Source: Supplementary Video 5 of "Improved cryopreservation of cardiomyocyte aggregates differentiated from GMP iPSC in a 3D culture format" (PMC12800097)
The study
The authors differentiate a human induced pluripotent stem cell line (R26, from cord blood) into cardiomyocyte aggregates in suspension culture, freeze them in different media, with or without a Y-27632 (ROCK inhibitor) pre-treatment, and assess them after thawing.

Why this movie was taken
It is part of the functional assessment. By its number it should show an aggregate frozen in the 10% human serum albumin medium (with DMSO) without Y-27632, thawed, cultured for 5 days and stimulated at 1 Hz. This is not certain: the supplement lists seven videos but only five files are labelled as videos, so it may be another stimulation video (fresh aggregate, 0.5 Hz, or Y-27632 pre-treated). For stimulation, electrodes were placed in the buffer around the aggregates (10 mA). Single panel, greyscale transmitted light, no fluorescent marker; 181 frames. No clock or scale bar is visible in the frames supplied; frame interval and scale are not given.

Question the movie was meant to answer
Does the aggregate move during electrical stimulation and, if so, where, how much and with what timing?

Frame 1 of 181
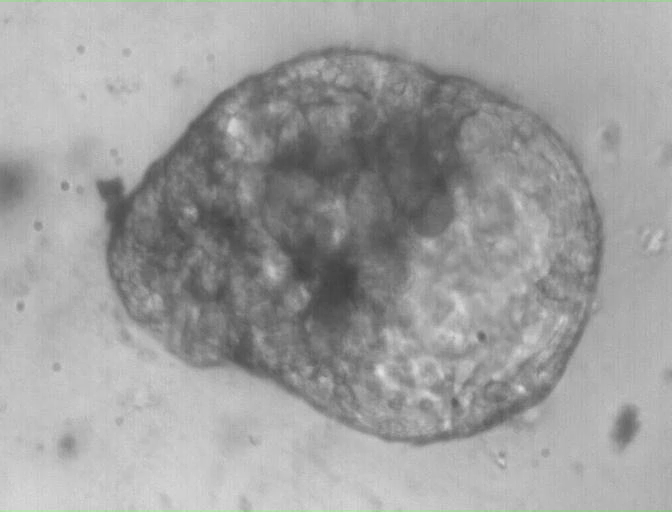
This is a cluster of human iPSC-derived cardiomyocytes, probably mixed with some non-muscle cells, held together by cell junctions and matrix. In cardiomyocytes generally, depolarisation opens L-type calcium channels, the entering calcium triggers release from the sarcoplasmic reticulum, and the sarcomeres shorten; gap junctions pass the excitation on, so a well-coupled aggregate twitches as one and relaxes as calcium is pumped away. Field pulses from electrodes in the buffer should trigger this cycle, and the test is whether the tissue, probably frozen, thawed and cultured for five days, still follows them. Freezing can kill cells, break junctions or leave muscle alive but unable to conduct, so where and when the tissue moves matters as much as whether it moves.

At this moment the aggregate is structurally coherent, with a continuous, smooth margin that suggests its surface cells still adhere to one another. It is not uniform: a narrower, more opaque lobe and central dense masses adjoin a broad translucent lobe, which may be thinner or partly hollow. Transmitted light reports thickness and scatter, so opacity identifies neither muscle nor dead cells. A small clump clings to the narrow end and particles, possibly shed cells, lie around it. One frame cannot show whether the muscle is resting or contracted.

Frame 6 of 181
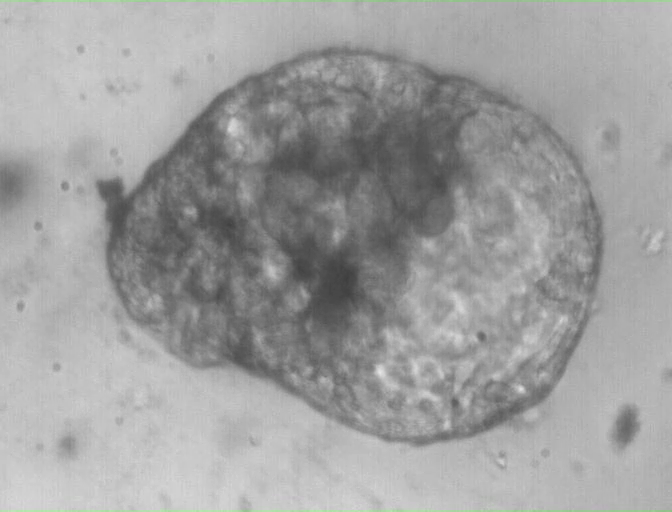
The muscle shows no clear contraction over this interval. The outer margin, the boundary between the dense lobe and the translucent one, and the attached clump all keep their places, and the slight texture changes inside the dense lobe are no larger than frame-to-frame flicker. Nothing shortens and then relaxes, so the sarcomeres are either at rest or producing too little shortening to deform the tissue visibly.

This does not yet show that the tissue failed to respond. Five frame steps at an unknown interval may cover only part of a stimulation cycle. Between pulses, healthy cardiomyocytes repolarise and hold cytosolic calcium low, so they would look just as still. Cells that were not excited, or active cells too few or too poorly coupled to move the mass, would look the same. For now, these frames give a baseline shape against which a twitch, and where it begins, can be judged.

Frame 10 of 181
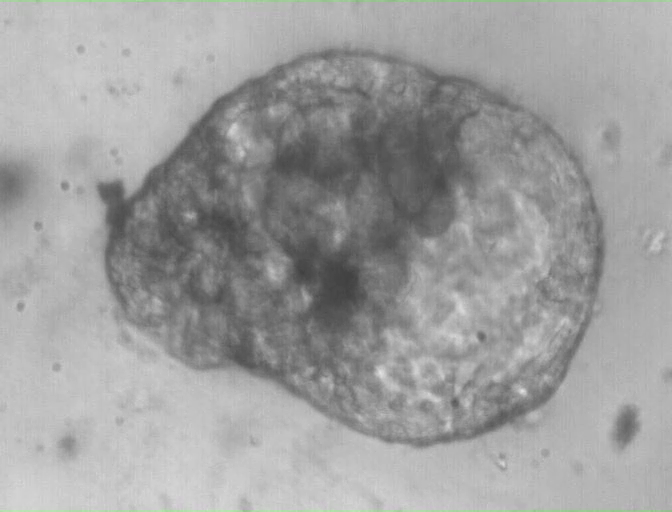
The muscle has started a twitch, after staying quiet through frame 7. From frame 8 the tissue in the opaque half moves: the flank between the attached clump and the broad body draws inward, by almost 1% of the aggregate's length at frame 10, the bright patch beneath it shifts and lengthens, and the clump and neighbouring dense masses are carried along. The free margin on the far side of the broad lobe moves outward by roughly half as much, as expected if shortening in one region redistributes a nearly constant volume. Debris beside that far margin keeps its place, which argues against stage movement, although slight rolling or out-of-plane motion of the aggregate could contribute.

The likely cause is calcium-activated sarcomere shortening, strongest in or near the narrow lobe. The middle of the translucent lobe barely moves, so it may be passively loaded, weakly contractile or simply not yet recruited. The earlier stillness now looks more like rest between beats than lost function. Relaxation has not appeared, and with no pulse marker this could be a paced or a spontaneous beat.

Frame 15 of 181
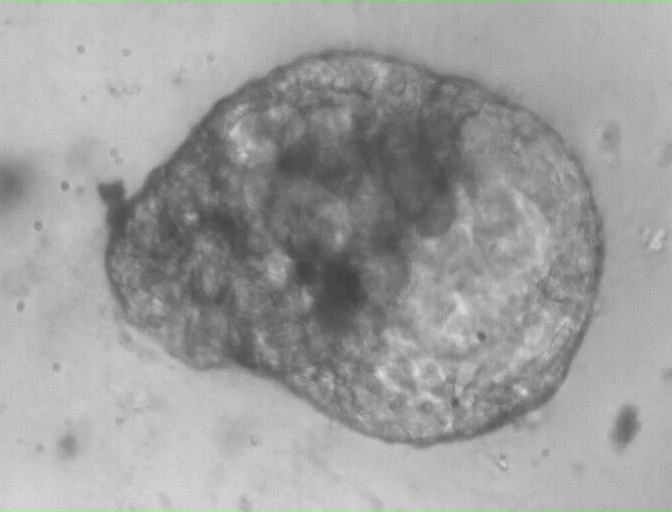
The muscle completes its shortening and is held near the peak of the twitch. The flank between the attached clump and the broad body goes on drawing inward until about frames 13-14, reaching a little over 1% of the aggregate's length, and at frame 15 it has given back only about a tenth of that. The bright patch beneath it stays lengthened and the dense masses and clump stay displaced, so relaxation is only beginning.

In cardiomyocytes, force peaks while cytosolic calcium is still raised and cross-bridges keep cycling; SERCA and sodium–calcium exchange then lower calcium, and stretched titin and matrix help restore length. A rise over about five frames followed by a rounded peak fits that sequence, although the frames show neither calcium nor voltage. The middle of the translucent lobe hardly moves while its far margin is pushed outward, so there is still no evidence that this lobe contracts. The movement is small and strongest in the dense half, which would fit either a limited active area or stiff, passive tissue loading the muscle. Pacing can only be judged if the twitch recurs at a regular interval.

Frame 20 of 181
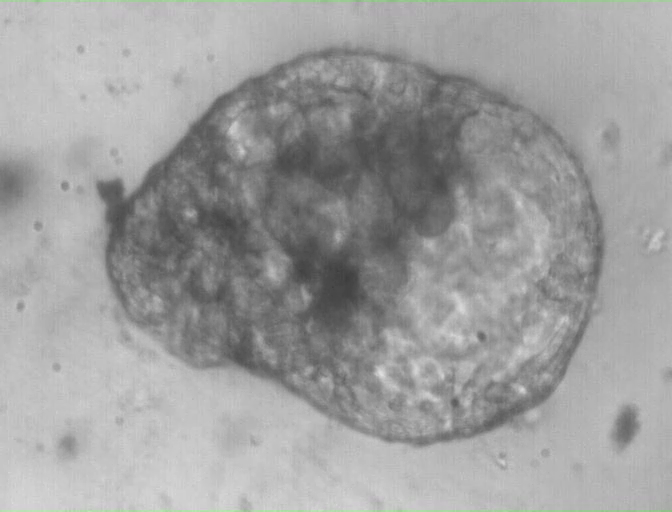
The muscle is now relaxing. From frame 15 to frame 20 the flank beside the attached clump moves back outward and the clump, bright patch and central dense masses return with it, so about two thirds of the shortening has been undone by frame 20 and roughly a third remains. No second twitch interrupts the return.

In cardiomyocytes generally, this phase follows calcium removal: SERCA and sodium–calcium exchange clear the cytosol, cross-bridges detach, and titin and matrix recoil. The return is slower than the onset, which took about five frames from first movement to peak and here leaves residual shortening six to seven frames after the peak. Slow calcium clearance or stiff, viscous tissue would both do this. The reversal along the same path makes a contraction cycle far more likely than drift of the aggregate, and argues against calcium overload holding the region shortened. One beat cannot give a rate, so it neither supports nor excludes capture at 1 Hz.

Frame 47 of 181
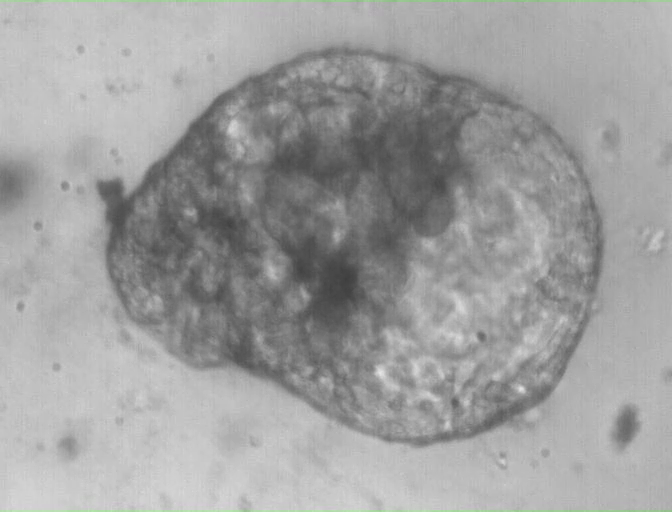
The muscle finishes relaxing and then beats a second time, so the first twitch was not an isolated event. The dense half reaches rest by about frames 25-27. From frame 29 the flank moves inward again, the bright patch beneath it shifts and lengthens, and the clump is carried along; this peaks near frame 34 and has eased back by about frame 44. At frame 47 the tissue is at rest. Repeated calcium release and reuptake in surviving cardiomyocytes is the likely driver, and movement of the same size at the same sites suggests the same cells are being re-excited.

The two onsets are about 20 frames apart. The second beat has much the same depth and duration as the first, with a fast onset and slower return. The resting flank now lies slightly further inward than before the first beat, by about a fifth of one beat's excursion, which could be slight residual shortening or the aggregate settling. The translucent lobe shows little movement at its middle, while its far margin is pushed outward with each beat, as passive loading would produce. Repetition supports retained excitability, but two beats cannot show capture at 1 Hz.

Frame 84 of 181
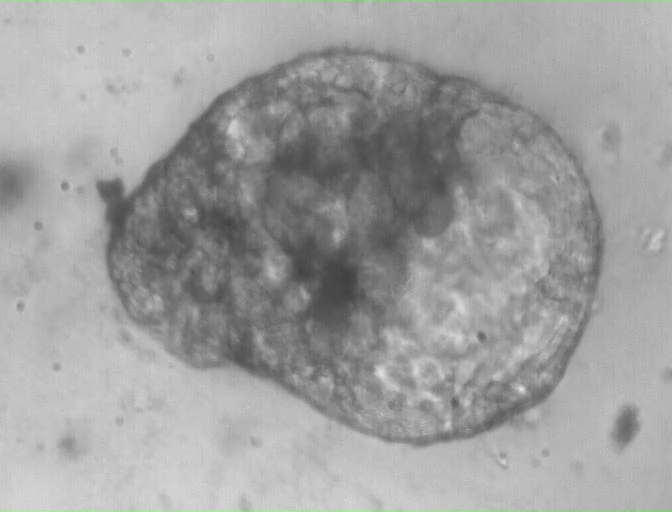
The muscle is still cycling, and it completes two beats in this interval, so repeated activity has not visibly exhausted it or loosened the aggregate. A beat begins at about frame 48, peaks near frames 52-54 and has eased by about frames 62-65; the next begins at frame 67, peaks at frame 72 and is back at rest by about frames 82-84. Each time the flank moves inward by a little over 1% of the aggregate's length, and the fold beside the central masses and the bright patch under the flank change with it.

Calcium release and reuptake in the same coupled cardiomyocytes probably drives this. The onset takes about five frames and the return about ten, as a twitch would, although tilting could exaggerate the displacement. The translucent lobe still shows no clear shortening of its own. The onsets since the second beat are about 19 frames apart, which strengthens the case for a rhythm. Pacing at 1 Hz would require roughly 19 frames per second, and spontaneous beating remains possible. Resting shape at frames 47, 65 and 84 agrees closely, so there is no growing contracture here.

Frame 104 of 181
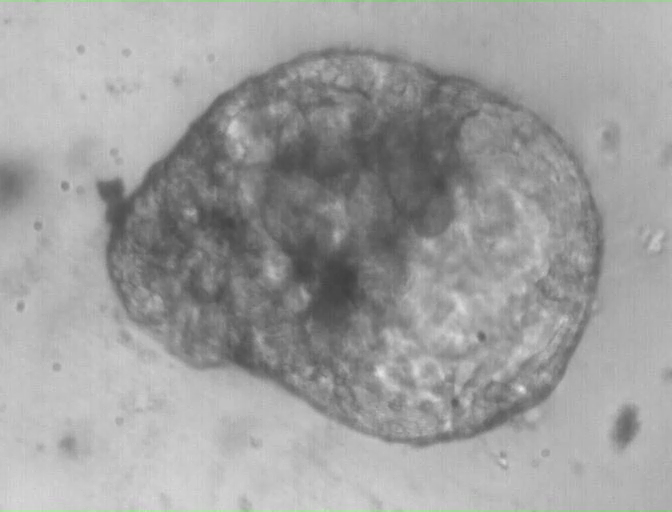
The muscle keeps cycling without visible decline: the same dense region deforms and recovers, and at frame 104 the tissue is back in its frame 84 shape. The beat begins at frame 86; by frames 87-91 the bright patch beneath the flank has changed form and moved toward the central masses, with the peak near frame 91. It is still altered at frame 94, then eases back by about frames 98-101. Repeated calcium release and reuptake in the same surviving cardiomyocytes probably drives this, with elastic recoil helping the return.

The flank and the attached clump swing inward and return to the same resting position, so there is no progressive contracture or loss of cohesion. The far margin of the broad lobe moves outward at the same time, nearly as far as the flank moves inward, while the lobe's middle barely moves. It still shows no clear shortening of its own, so it is more likely pushed and stretched than contracting.

Beats beginning near frames 8, 29, 48, 67 and 86 give a spacing of about 19-20 frames with none missed in between. Regularity alone cannot separate paced capture from steady spontaneous beating.

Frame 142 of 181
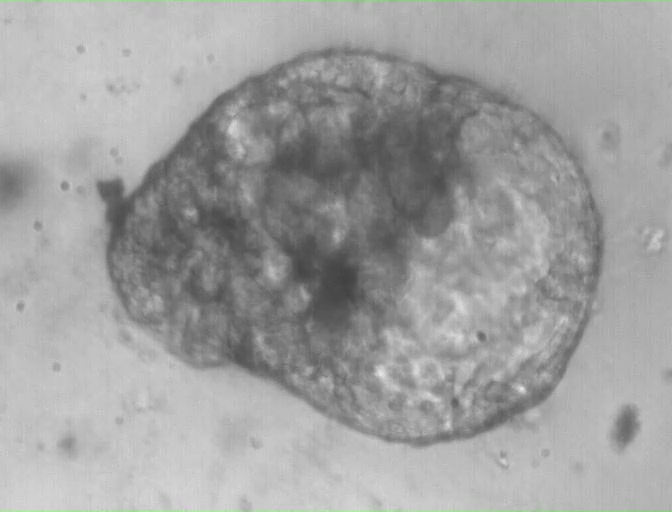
The same muscle contracts and relaxes twice more, with no sign of fatigue, contracture or loss of cohesion: at frame 142 the dense masses, margin and attached clump have nearly the same relaxed geometry as at frame 104. One beat begins at frame 105, peaks near frame 110 and has largely eased by about frame 119. The next begins at frame 124; the tissue is clearly deformed by frame 128, when the bright patch beneath the flank broadens and shifts toward the central masses, peaks at about frames 129-131, and the deformation is largely gone by 138-140. Shortening over about five frames and a slower return fit rapid calcium release, then reuptake and elastic recoil.

Both onsets fall where the earlier spacing of about 19 frames predicts, and the depth of the beats is unchanged, strengthening the case for a stable rhythm. Such regularity fits paced capture, but a steady spontaneous pacemaker could also produce it. Inward movement remains strongest in the dense half. The translucent lobe again shows no clear shortening of its own, so it may be passive tissue or muscle too weak to deform it visibly.

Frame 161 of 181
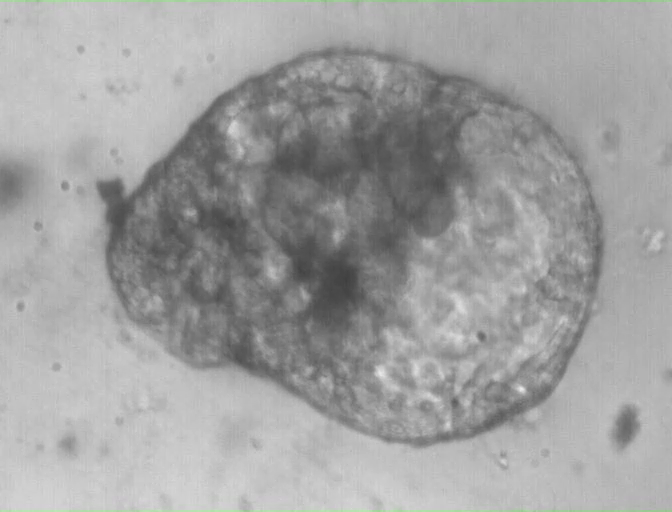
The muscle completes another contraction and relaxation, then settles into nearly the same resting shape, so the surviving cardiomyocytes still cycle without visible fatigue. The dense tissue is relaxed at frame 142 and begins to move at about frame 144. By frame 145 the bright patch beneath the flank has broadened toward the central masses. Deformation peaks near frame 148, has fallen by half at about frame 153-154, and is largely gone by frames 156-157; the tissue stays relaxed through frame 161. Return to the same form probably reflects calcium clearance and elastic recoil that keep pace with the beat, leaving a real diastole, though a short one.

The onset again fits a spacing of about 19 frames. If that interval were 1 s, the deformation would last about 0.43 s at half its depth and about 0.7 s from start to near-full recovery, plausible for iPSC-derived cardiomyocytes, but the frame rate is unknown and steady spontaneous beating would look the same. The flank and clump move inward and the far margin of the translucent lobe outward, as in earlier beats, so force neither spreads visibly nor weakens.

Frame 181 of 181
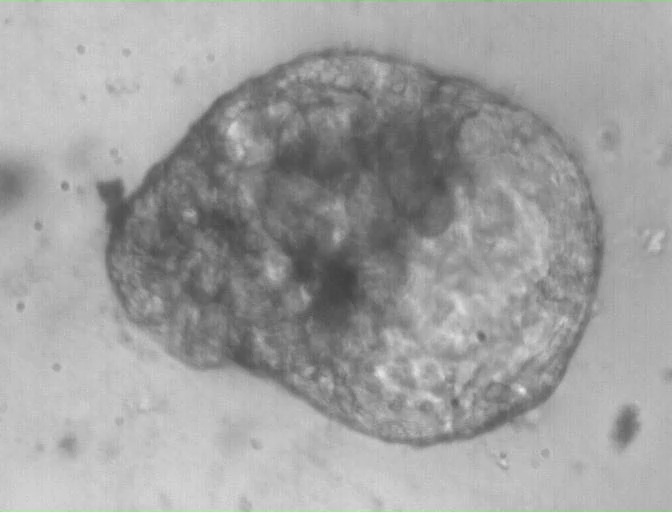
The muscle completes one more beat and starts another, and the dense region deforms as before, so the surviving cardiomyocytes still contract without visible weakening. Relaxed tissue at frame 161 is already moving at frame 162; the bright patch beneath the flank is broadened by frame 164, deformation peaks near frame 166, has fallen by half at about frame 172 and is nearly gone by frames 176-178. The tissue holds this resting form through frame 180. At frame 181 the flank moves inward again, about 19 frames after the last onset, so this is most likely the first moment of the next beat.

The same coupled cells are probably being re-excited regularly. The resting flank now lies further inward than at the start of the movie, by about a third of one beat's excursion, although the depth of each beat is unchanged. Slight residual shortening or slow settling of the aggregate could explain this; it is too small to call contracture. The aggregate moves modestly, by inward movement of the dense half and outward displacement of the far margin, with stable timing and no loss of cohesion. The translucent lobe never clearly shortens on its own. That supports retained excitability and contractility, but without pulse marks or a frame rate, this recording alone cannot separate 1 Hz capture from steady spontaneous beating.

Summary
Human iPSC-derived cardiomyocytes in this aggregate are excited, release calcium and shorten their sarcomeres, then relax as calcium is cleared; this chain is known from other work, since the movie shows only movement. The tissue makes nine complete beats, starting near frames 8, 29, 48, 67, 86, 105, 124, 144 and 162, and a tenth is just starting at frame 181. Each time, the flank beside the attached clump moves inward over about five frames and eases back over roughly ten, while the clump, bright patch and dense masses move with it. The muscle then rests briefly before the next beat.

Beat depth barely changes and the tissue stays coherent, so there is no visible fatigue. The resting flank creeps inward over the movie by about a third of one beat's excursion, mostly during the first few beats. This could be slight residual shortening or slow settling; it is not stage drift, because debris beside the broad lobe stays put.

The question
Largely answered for movement, and answered with good support for pacing. The aggregate clearly moves. The narrow lobe and flank move inward by about 1.1% of the aggregate's length, and the far lower margin of the broad lobe moves outward nearly as much (about 0.9%), while the middle of that lobe hardly moves and projected area stays constant within about 0.2%. Timing is regular, about 19 frames per beat. The paper's Supplementary Video 4 shows the same aggregate, with the same clump and debris, beating every 37.4 frames with the same twitch width (about 8.3 frames at half depth in both). The beat interval therefore changed almost exactly twofold without a change in sampling, and a second aggregate shows the same pair of intervals in Videos 2 and 3. This is what one-to-one capture at 0.5 and 1 Hz predicts, and it would put the frame rate near 19 per second and this movie at about 9.5 s. A spontaneous pacemaker would have to double its rate by chance. There are still no pulse marks and no unpaced recording of this aggregate.

The freezing condition is not settled. Videos 2 and 3 do not fit the supplement's list by number, since they show one aggregate at two rates. If the two 0.5/1 Hz pairs follow the order of the list, this movie could be the Y-27632 pre-treated aggregate rather than the untreated one.

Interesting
First, re-lengthening is slower than onset: the middle part of the return takes about one and a half times as long as the middle part of the rise, followed by a slow tail. At 1 Hz, deformation would last about 0.43 s at half depth, close to half the cycle. This could mean slow calcium removal or stiff, viscous tissue. It need not be freezing damage: in hiPSC-cardiomyocyte monolayers paced at 1 Hz, contraction and relaxation times were very similar in fresh and cryopreserved cells [PMC7611364]. Calcium imaging alongside motion, with fresh controls, would test it.

Second, shortening is not uniform. The narrow lobe shortens by about 1.5% across its width, from the flank toward the opposite notch, and widens at right angles by about as much; the central dense masses also shorten. The translucent lobe shows little net shortening, and its far wall is stretched outward. It is probably passively loaded, perhaps thin-walled or fluid-filled, or it may contain weak muscle. I am moderately confident, because rolling or focus change could add to the pattern; optical sections with troponin staining would help.

Third, the flank and the far margin start moving within about one frame of each other, so no spread of excitation is visible. None would be expected at this frame rate: hiPSC-cardiomyocyte sheets conduct at about 0.2 m/s [PMC7511828], which would cross an aggregate of a few hundred micrometres in a few milliseconds. Fast voltage imaging would be needed to find where each beat begins.

